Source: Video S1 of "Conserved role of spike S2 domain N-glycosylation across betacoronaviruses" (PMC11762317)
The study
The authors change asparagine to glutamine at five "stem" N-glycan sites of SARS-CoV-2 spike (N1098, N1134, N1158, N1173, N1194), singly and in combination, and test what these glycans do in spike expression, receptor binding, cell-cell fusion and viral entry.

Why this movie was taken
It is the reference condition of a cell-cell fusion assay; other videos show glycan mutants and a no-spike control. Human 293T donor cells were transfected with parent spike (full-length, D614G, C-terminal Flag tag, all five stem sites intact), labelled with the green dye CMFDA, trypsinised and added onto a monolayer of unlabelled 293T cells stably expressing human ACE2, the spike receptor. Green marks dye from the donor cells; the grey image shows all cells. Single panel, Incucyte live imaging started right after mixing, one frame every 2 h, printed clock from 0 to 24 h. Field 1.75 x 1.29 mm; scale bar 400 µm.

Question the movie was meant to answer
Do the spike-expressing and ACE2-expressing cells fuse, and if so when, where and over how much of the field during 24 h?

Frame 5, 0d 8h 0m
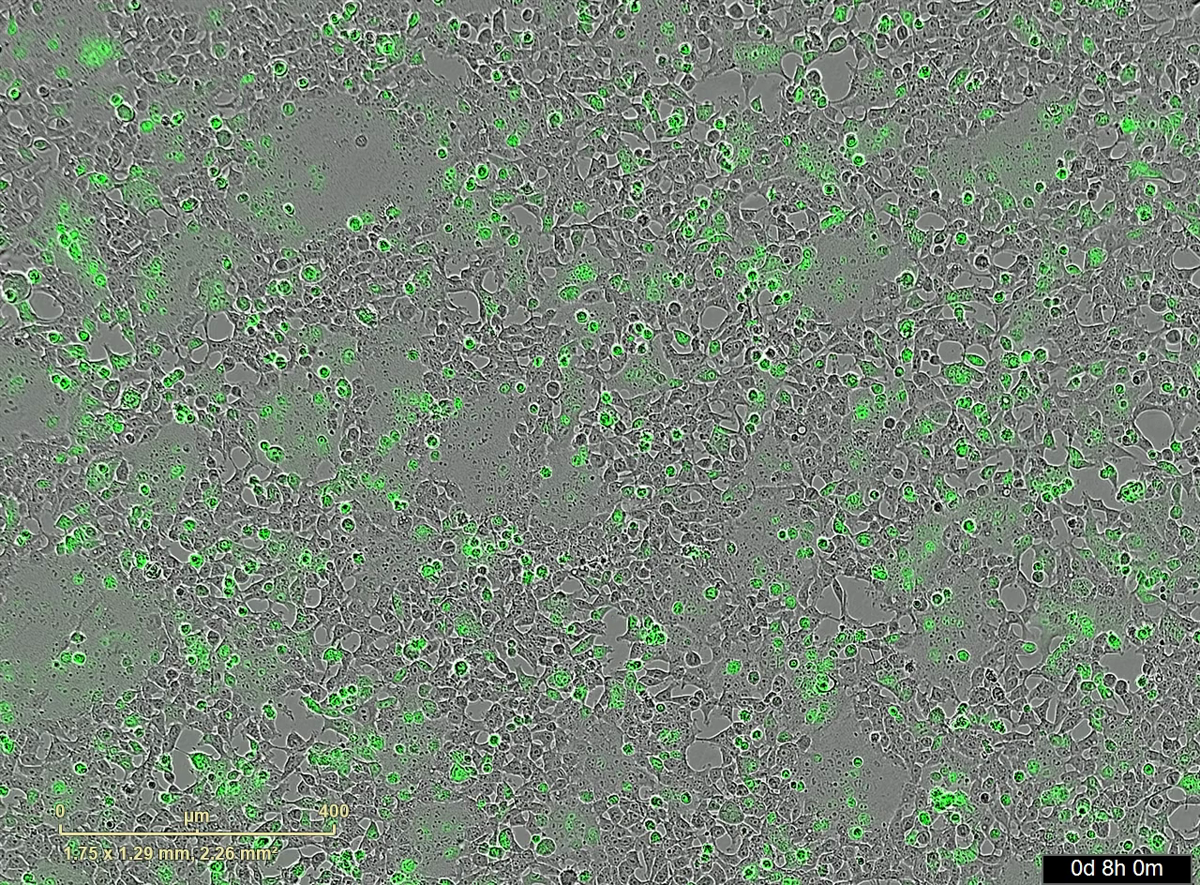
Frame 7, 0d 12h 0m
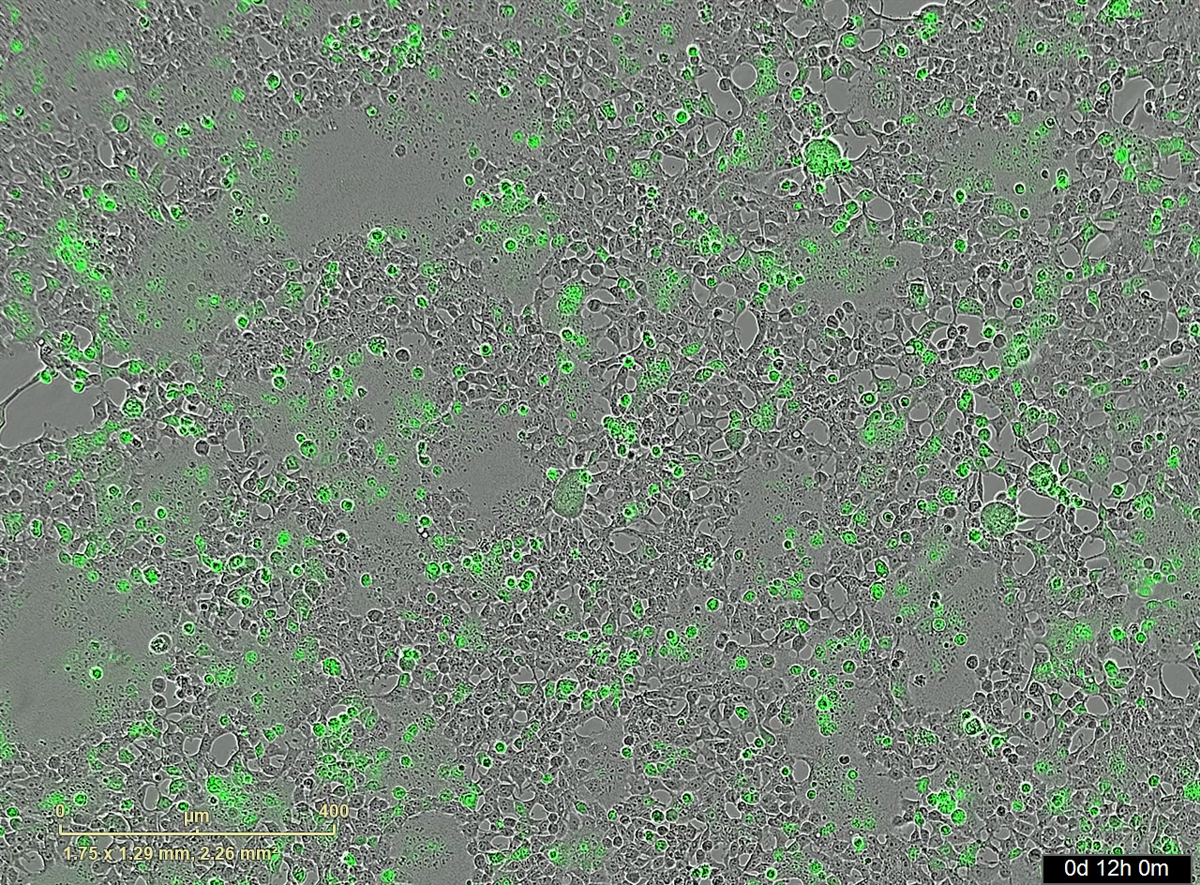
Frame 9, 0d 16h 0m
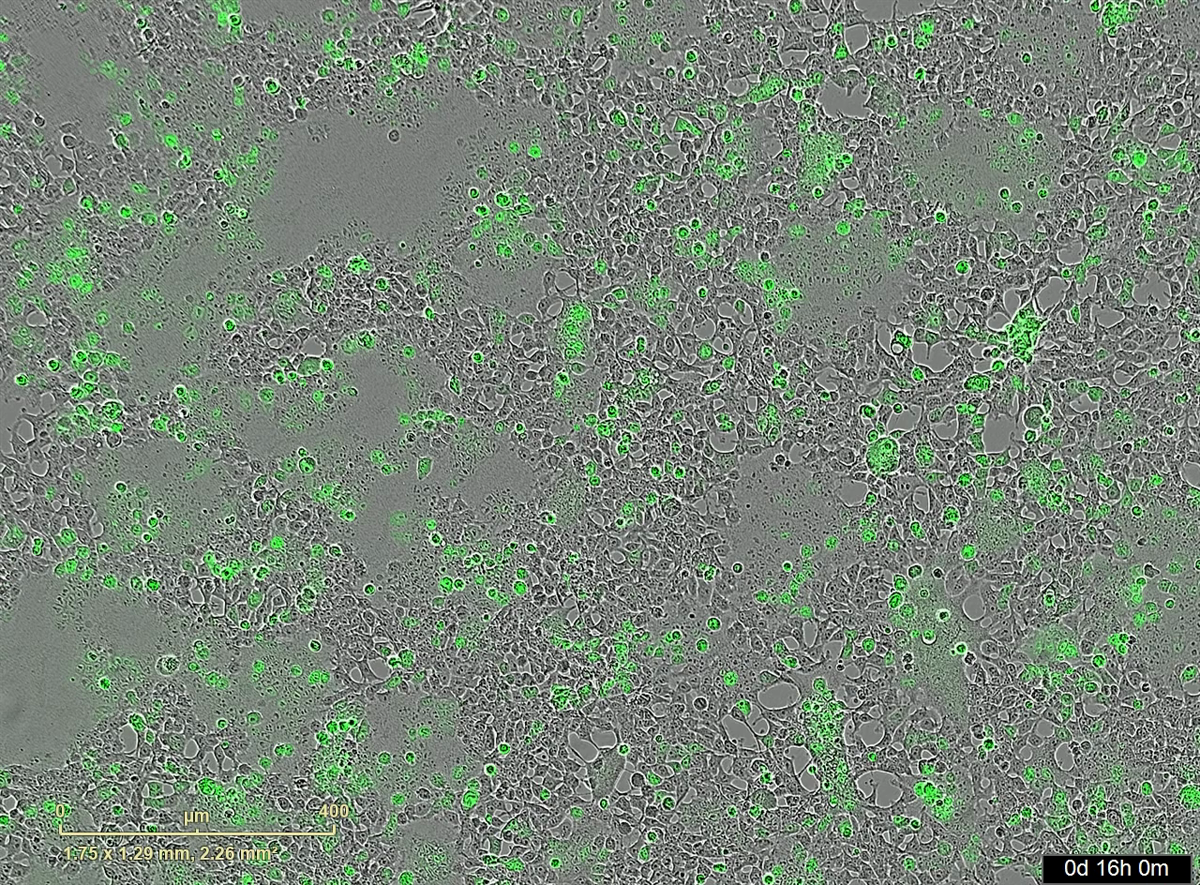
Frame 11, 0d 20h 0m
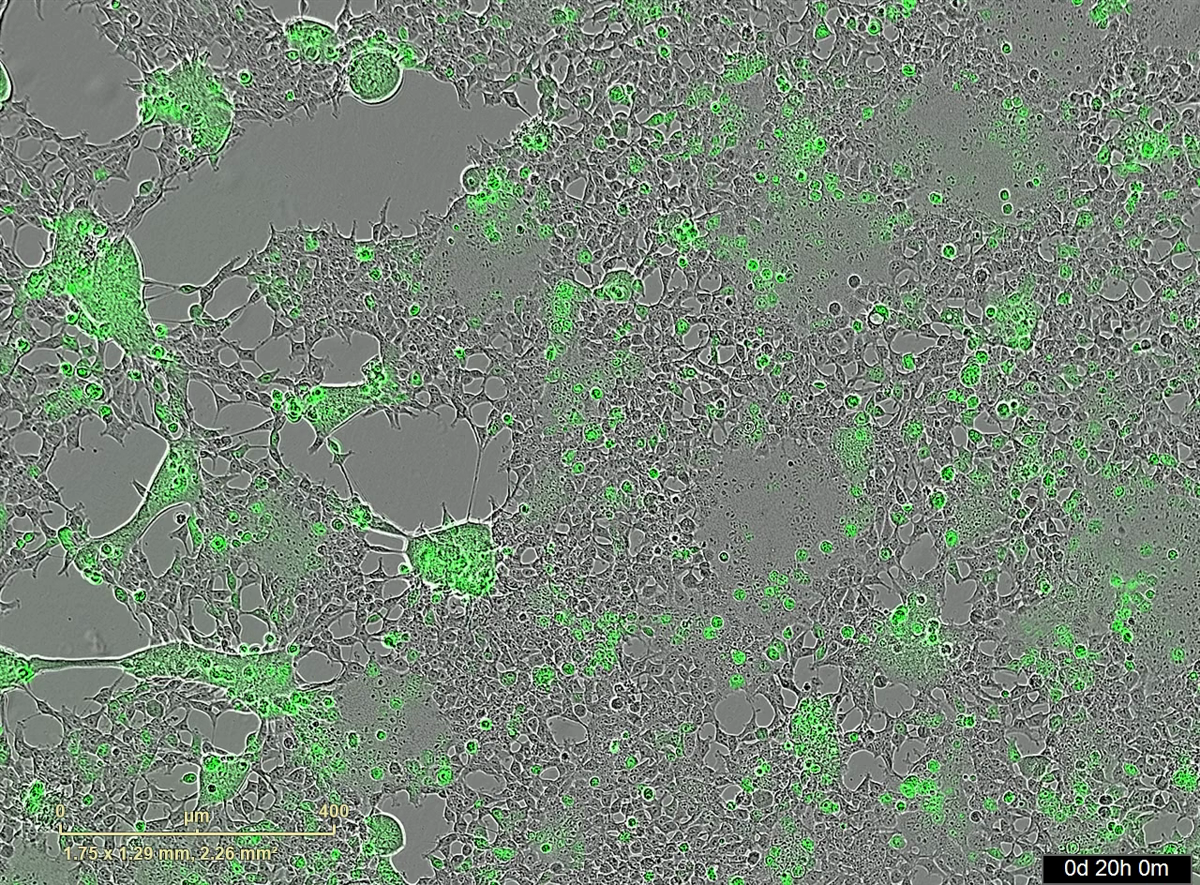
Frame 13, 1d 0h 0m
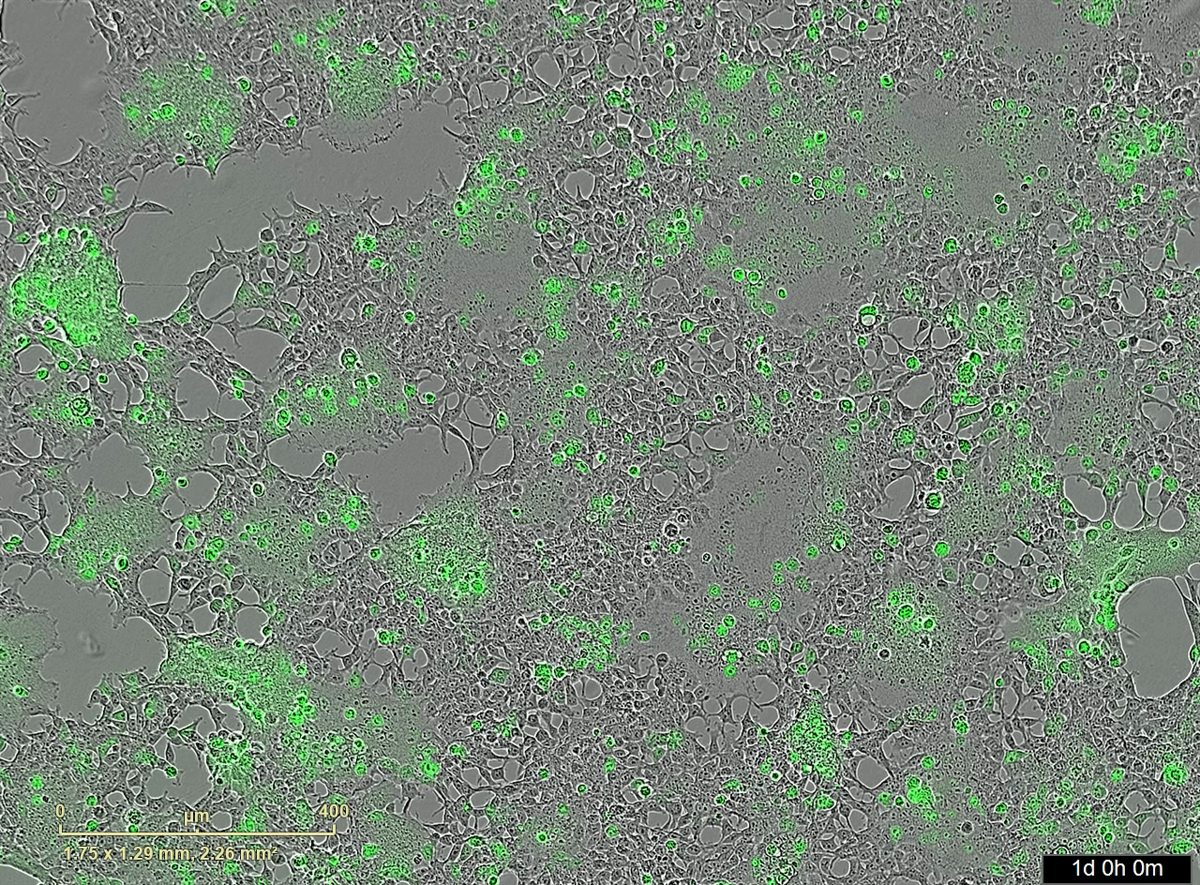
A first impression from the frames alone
Collapsed syncytia survive and spread again within about 2–4 h. Seen: large flat syncytia (16 h) become dense, dye-rich bodies and taut straps by 20 h. By 24 h most are flat, granular, dye-bearing sheets with advancing, scalloped margins, and only the left-edge mass stays dense. The dye signal in the left half did not drop at collapse. Known: collapse of spike syncytia is often read as a step toward lysis or pyroptosis, and CMFDA products leak out when membranes fail. Inference: the collapse is a contractile, largely reversible state of a living multinucleated cell. An endpoint image at 20 h would score the same syncytia as dying, or as lost fused area. The respread sheets are smaller than the originals, so recovery is incomplete or still under way.

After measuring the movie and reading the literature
Collapsed virus-spike giant cells flatten out again
In one movie, giant cells fused by coronavirus spike suddenly pull into dense balls and leave bare holes, yet 6 of the 8 large ones measured thin out or spread again within about 2 to 6 hours and largely keep their dye, instead of bursting.

What cannot be settled comes first. These files hold no death dye, nuclear marker, actin reporter or drug, so survival is inferred, and contraction and mitosis are untested. There is one parent-spike field.

Human cells carrying coronavirus spike fuse with ACE2 cells into thin sheets holding many nuclei. Between 16 and 20 h several sheets pull in abruptly, leaving bare plastic, straps and dense green bodies. The first reader proposed a reversible state, not death. The pixels support reversibility for most bodies.

I measured eight large bodies; six lost density again by 24 h. Six of the eight were found automatically: four fell and two did not. The upper-left body's dense area went from 289 µm2 at 18 h to 7,245 at 20 h and 1,933 at 24 h, while its window kept 89% of its green. The left-edge mass stayed dense, as the reader said. The lower-left mass flattened to the eye but not by this metric. Two bodies were chosen by eye. One, in the right half, was flat at 16 h, a ball on strands at 18 h and spreading at 20 h. The other went from sphere to lobed mass to flat sheet with a scalloped margin. As a control on selection, none of 14 dense detections in the G1 mutant movie fell this way.

That control also cuts the other way: three small G1 episodes seen by eye are not confirmed by measurement. The other three movies have little or no fusion and no detections. Some local green was lost, up to about a fifth, so partial leakage is possible.

Fresh margins and mostly retained dye are hard to square with lysis. Contraction fits the taut edges; rounding for a failed division fits the ball, lobed and flat stages. A field shift at 18-20 h may have helped trigger the left-half cluster, but the right-half ball had already formed by 18 h.

The source paper saw the collapse and called it 'cell rupture'. It does not describe recovery. Its Fig. 2 measures area at 16 h, so its conclusions stand, and its supplement adds only video titles. The nearest paper I opened, PMC8384103, follows such syncytia to lytic death; others describe disintegration or senescent shrinkage. Rounding and respreading of ordinary cells is well known. What is left as new is respreading of collapsed spike syncytia, in six of eight bodies of one field. Images taken at 18-22 h could mistake a temporary shape for loss.

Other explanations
1. Mitotic rounding of a syncytium with failed division, then respreading (about 30%). For: ball on retraction strands; smooth, lobed, then flat sequence; 2-4 h. Against: large sheets open holes and form straps before rounding. My texture and dark-spot test was uninformative.
2. Terminal rupture or pyroptosis, the source's 'cell rupture' and PMC8384103 (about 8% for the 6; open for the 2 that stay dense). For: sudden holes, 12-21% loss of thresholded green in two bodies. Against: renewed flattening with new margins. A local tear that reseals fits everything seen.
3. The 24 h sheets are newly fused neighbours (under 5%). Against: same place and dye over 2 h steps. Some new fusion adding to the sheets is not excluded, notably lower left, where window green rises 32.8 to 36.9.
4. Handling or focus artefact (under 5% as sole cause). A field shift of about 18 px at 18-20 h occurs in parent, G1 and G1345 and may have helped trigger the left-half cluster; the star had already collapsed by 18 h and a right-edge sheet collapses at 24 h.

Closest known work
Nearest, opened: PMC8384103. Same: spike/ACE2 syncytia (HeLa) followed live, with bubbles and sudden rupture. Differs: end is death (LDH release, caspase-9/GSDME). Left as new: flattening again after collapse, in 6 of 8 bodies of one 293T field.
PMC11326701 (passages): spike syncytia survive as senescent cells with smaller area per nucleus. Same: shrinkage with survival. Differs: no re-expansion in passages read.
PMC8104966 (passages): one-way sequence to vacuoles and disintegration by 48-72 h.
PMC8530504 (keyword read only): micronuclei in spike syncytia; nothing on rounding found.
PMC7614879, PMC10165398 (not opened; abstracts): rounding and respreading of ordinary cells in mitosis, and rounding in interphase after adhesion loss; same kind of shape cycle, not syncytia.
Nine searches gave no report of viral syncytia respreading after collapse.

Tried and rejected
Texture and dark-spot density for nuclei or mitosis: values overlap, uninformative. First 'top' window misplaced; redone in a check. Two a check windows are not counted: 'bottom' held no collapsed body, 'bottom left' showed no fall in dense fraction (0.111, 0.114, 0.128) although its sphere at 22 h looks looser at 24 h. The 'left blob' falls (0.052, 0.027, 0.009) but part lies outside the field, so it is not counted. Lower left: density metric goes against respreading (8,400 to 10,400 µm2), images for it. G1 small episodes: not confirmed by the detector, which sampled 20 and 22 h while two of the three peaked at 18 h. 'Flat fraction' before 18 h mixes syncytium interior with bare plastic. Small earlier cycles from about 10 h are by eye only.

